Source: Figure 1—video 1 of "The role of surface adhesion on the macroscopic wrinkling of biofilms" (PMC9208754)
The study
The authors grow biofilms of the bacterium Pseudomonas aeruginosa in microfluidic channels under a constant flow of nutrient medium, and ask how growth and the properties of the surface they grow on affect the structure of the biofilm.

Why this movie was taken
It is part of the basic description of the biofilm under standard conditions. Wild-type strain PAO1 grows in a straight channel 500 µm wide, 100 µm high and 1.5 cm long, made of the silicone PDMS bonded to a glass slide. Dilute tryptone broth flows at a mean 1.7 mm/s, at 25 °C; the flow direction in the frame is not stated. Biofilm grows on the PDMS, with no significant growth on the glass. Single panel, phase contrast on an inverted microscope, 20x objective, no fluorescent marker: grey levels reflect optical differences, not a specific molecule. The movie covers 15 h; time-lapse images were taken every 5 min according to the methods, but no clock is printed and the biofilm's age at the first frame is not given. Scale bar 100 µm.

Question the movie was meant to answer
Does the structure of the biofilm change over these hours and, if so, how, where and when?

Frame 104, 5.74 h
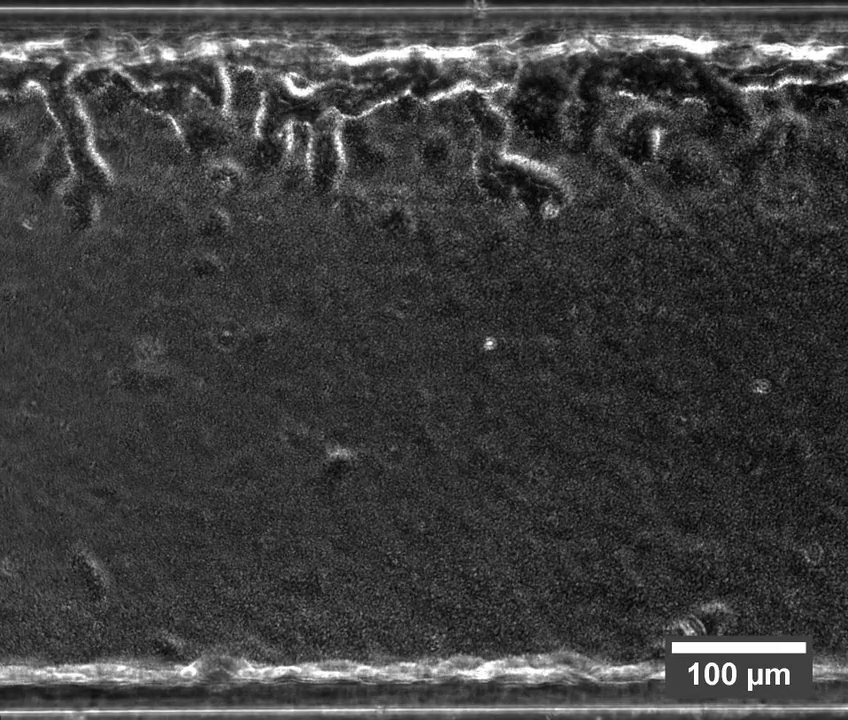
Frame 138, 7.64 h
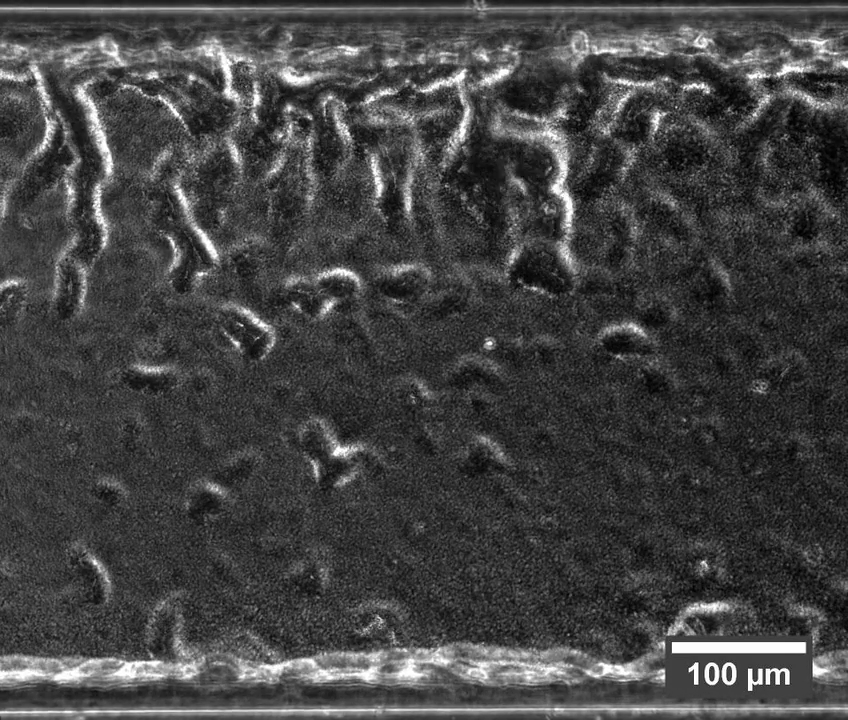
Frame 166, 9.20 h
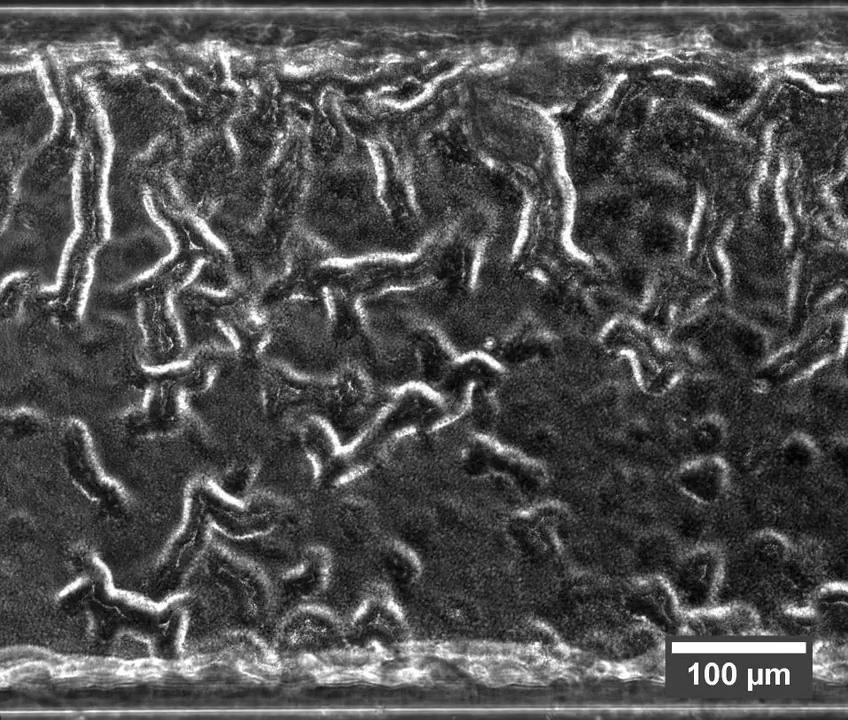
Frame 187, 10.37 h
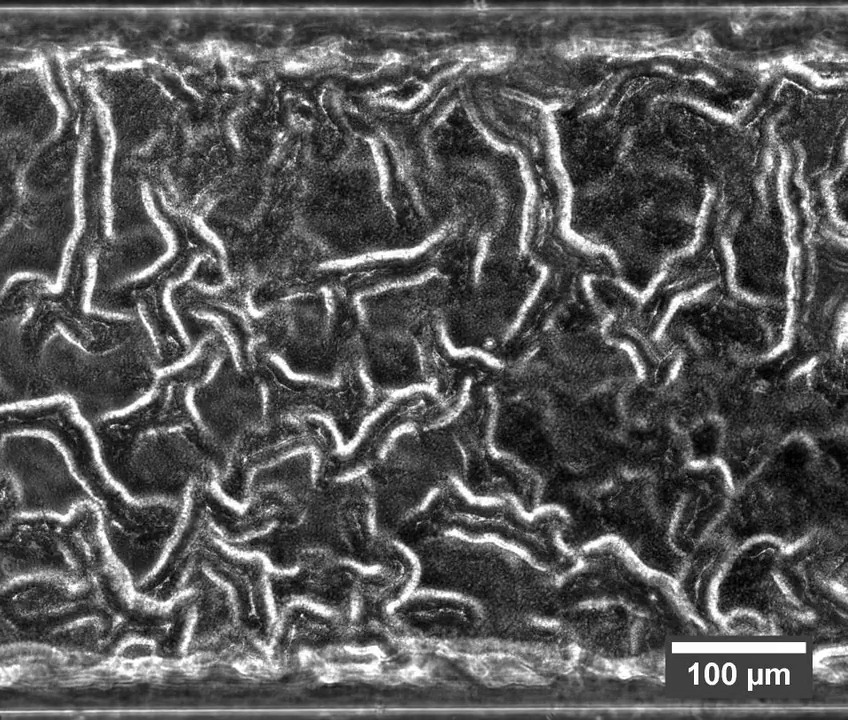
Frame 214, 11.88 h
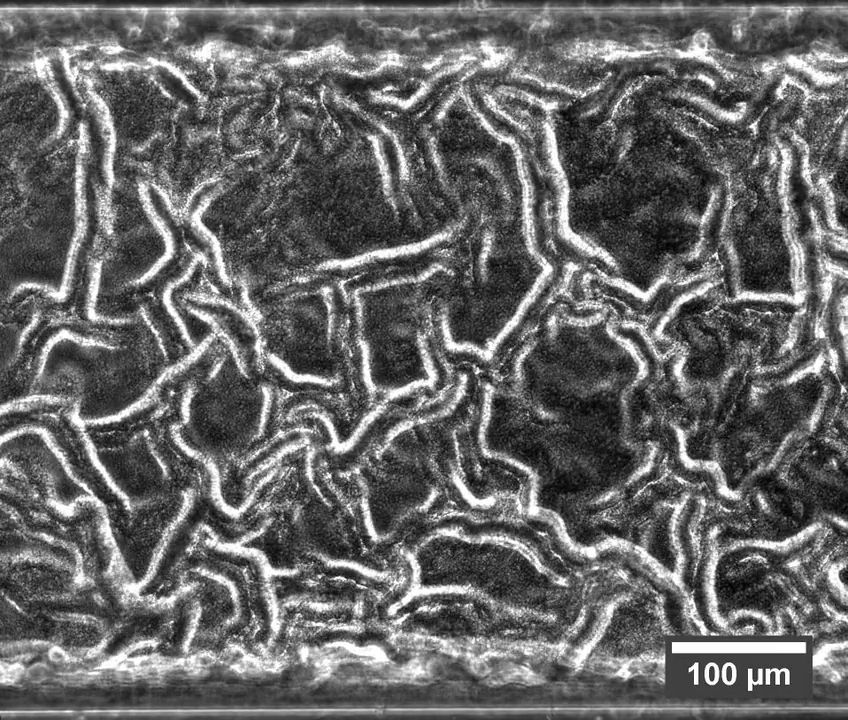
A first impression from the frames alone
Stop-and-go buckling: folds tens of micrometres long appear within minutes after hours of slow change. Frames and notes: separate jumps occur at 7.36-7.53, just before 9.20, 9.37-9.48 and 10.20-10.32 h, each at a different site, while nearby flat film and older folds change little. Cell division takes far longer than these jumps (established knowledge), so growth cannot directly supply the area so quickly. Inference: stored elastic energy is released when adhesion fails, possibly with avalanche-like statistics or one jump triggering another. Jumps also mean that structure can change faster than the imaging interval resolves. A brief flow or pressure disturbance remains an alternative.

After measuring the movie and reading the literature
A few biofilm patches shift in single intervals
As a bacterial film buckles off its silicone ceiling, folding usually takes most of an hour, but at two of four sites named by the first reader part of the change came within one 4-5 minute imaging interval, and why is untested.

As the P. aeruginosa film thickens on the silicone ceiling, folds spread into a network. The first reader proposed that folds jump into place after hours of slow change. The pixels support a weaker statement. None of the four named sites makes most of its change in one interval (largest share 36%). Two of the four, at frames 136-138 and 186, have local bursts. The other two, near 9.2 and 9.4 h, start abruptly and then ramp for about ten intervals.

The file repeats almost every sixth image, leaving 225 distinct images 4 or 5 min apart. With repeats removed, the median patch takes about 12.6 intervals, roughly 50-60 min, to go from 10 to 90% of its change; 17 of 1,635 overlapping patches make more than half their change in one interval. A time-smoothed copy gave no sharp steps, though its added noise was measured in a quiet area.

The strongest burst is in the lower-left corner between frames 184 and 186. New folds appear over about 11,000 um2 and one ridge of an older fold moves about 5 um, while mid-channel film moves less than 0.03 px. The ridge was already accelerating (1, 2, then 7 px per interval), and the structure goes on relaxing for about an hour. The finger and blister step at 136 and 138, again with faster change just before. A further burst at 121 coincides with a small field shift and is weaker.

Growth loading a compressed film, with peeling or refolding that sometimes speeds up, is the most likely account. The paper supplies the threshold mechanism and shows that fold number is frozen without nutrients. Stress, adhesion, height and pressure were not measured here, so stored elastic energy and adhesion failure are untested, and fast continuous growth fits nearly as well. Phase fringes may exaggerate suddenness. A flow pulse is not excluded: a quiet region dims at 186 and two right-hand sites are changing then, although they began earlier. Avalanches and triggering are not shown (p=0.056).

The paper describes evolution over hours and, in the text and the figures opened (1, 3, 4), no individual jumps. Related biofilm work reports delamination over hours. Instability of buckled films is ordinary mechanics, so this is a possible new instance of a known kind, from one movie; the other three cannot test it. Imaging every few seconds with pressure and height recorded would decide.

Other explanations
1. Fast but continuous growth of the peeled area, without any unstable jump. ~20%. For: precursors and tails at both burst sites; ramps at the other two. Against: at 186 the local change is 3x that of the intervals on either side. Needs imaging every few seconds, not available.
2. Optical threshold: smooth lifting made sudden by phase fringes. ~15%. For: blister interior contrast changes at 136. Against: at 186 a ridge moves 7 px and surroundings re-form. Needs height data.
3. Flow or pressure pulse. ~10%. For: quiet-area brightness falls 2.8 levels at 186 (SD 1.1, 6th largest of 224), and two right-hand sites change at about the same time. Against: those began earlier and ramp for ~10 intervals; no field shift at 186; steady syringe pump; large field-wide changes (frames 15, 75, 106, 126) do not match the bursts. A brief pulse that springs back is not excluded. Needs a pressure record.
4. Stage, focus or repeated frames. <5% for 136, 138, 186; possible in part for 121; frame 249 is of this kind.
5. Triggering or clustering: counts in frames 162-195 have variance/mean 1.42, p=0.056 against Poisson; not shown.

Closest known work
Nearest opened: PMC9208754 (source): same film, threshold criterion for delamination; what is left as new is only the timing of single folds, local bursts at 2 of 4 sites in one movie.
PMC6453567 (V. cholerae on agar, passages opened): wrinkling then delaminated blisters within a 2 h window; movies at 15 min steps; no sudden single-fold events in the passages returned.
PMC8579398 (E. coli on agar, passages opened): delaminated-buckle area over time; none in the passages returned.
PMC8157956 (V. cholerae pellicles, passages opened): rapid wrinkle-to-ridge transition; liquid surface.
PMC5263886 (inorganic telephone-cord blisters, abstract only): growth and coalescence of buckled blisters.
Unstable crack advance and snap-through in buckled films are established mechanics (general knowledge). 8 searches of open papers found no report of minute-scale fold jumps in biofilms; papers outside that collection were not searched.

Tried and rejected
Raw frame differences (repeated frames removed). Treating all four named sites as jumps (two are ramps with fast starts; none makes most of its change in one interval). Clustering test (p=0.056, inconclusive). Avalanche sizes: 63 clusters, one dominant, artefacts included, so no law fitted. Automatic scale-bar measurement failed. Fig. 5 movies as a flow control: too short and close-up.

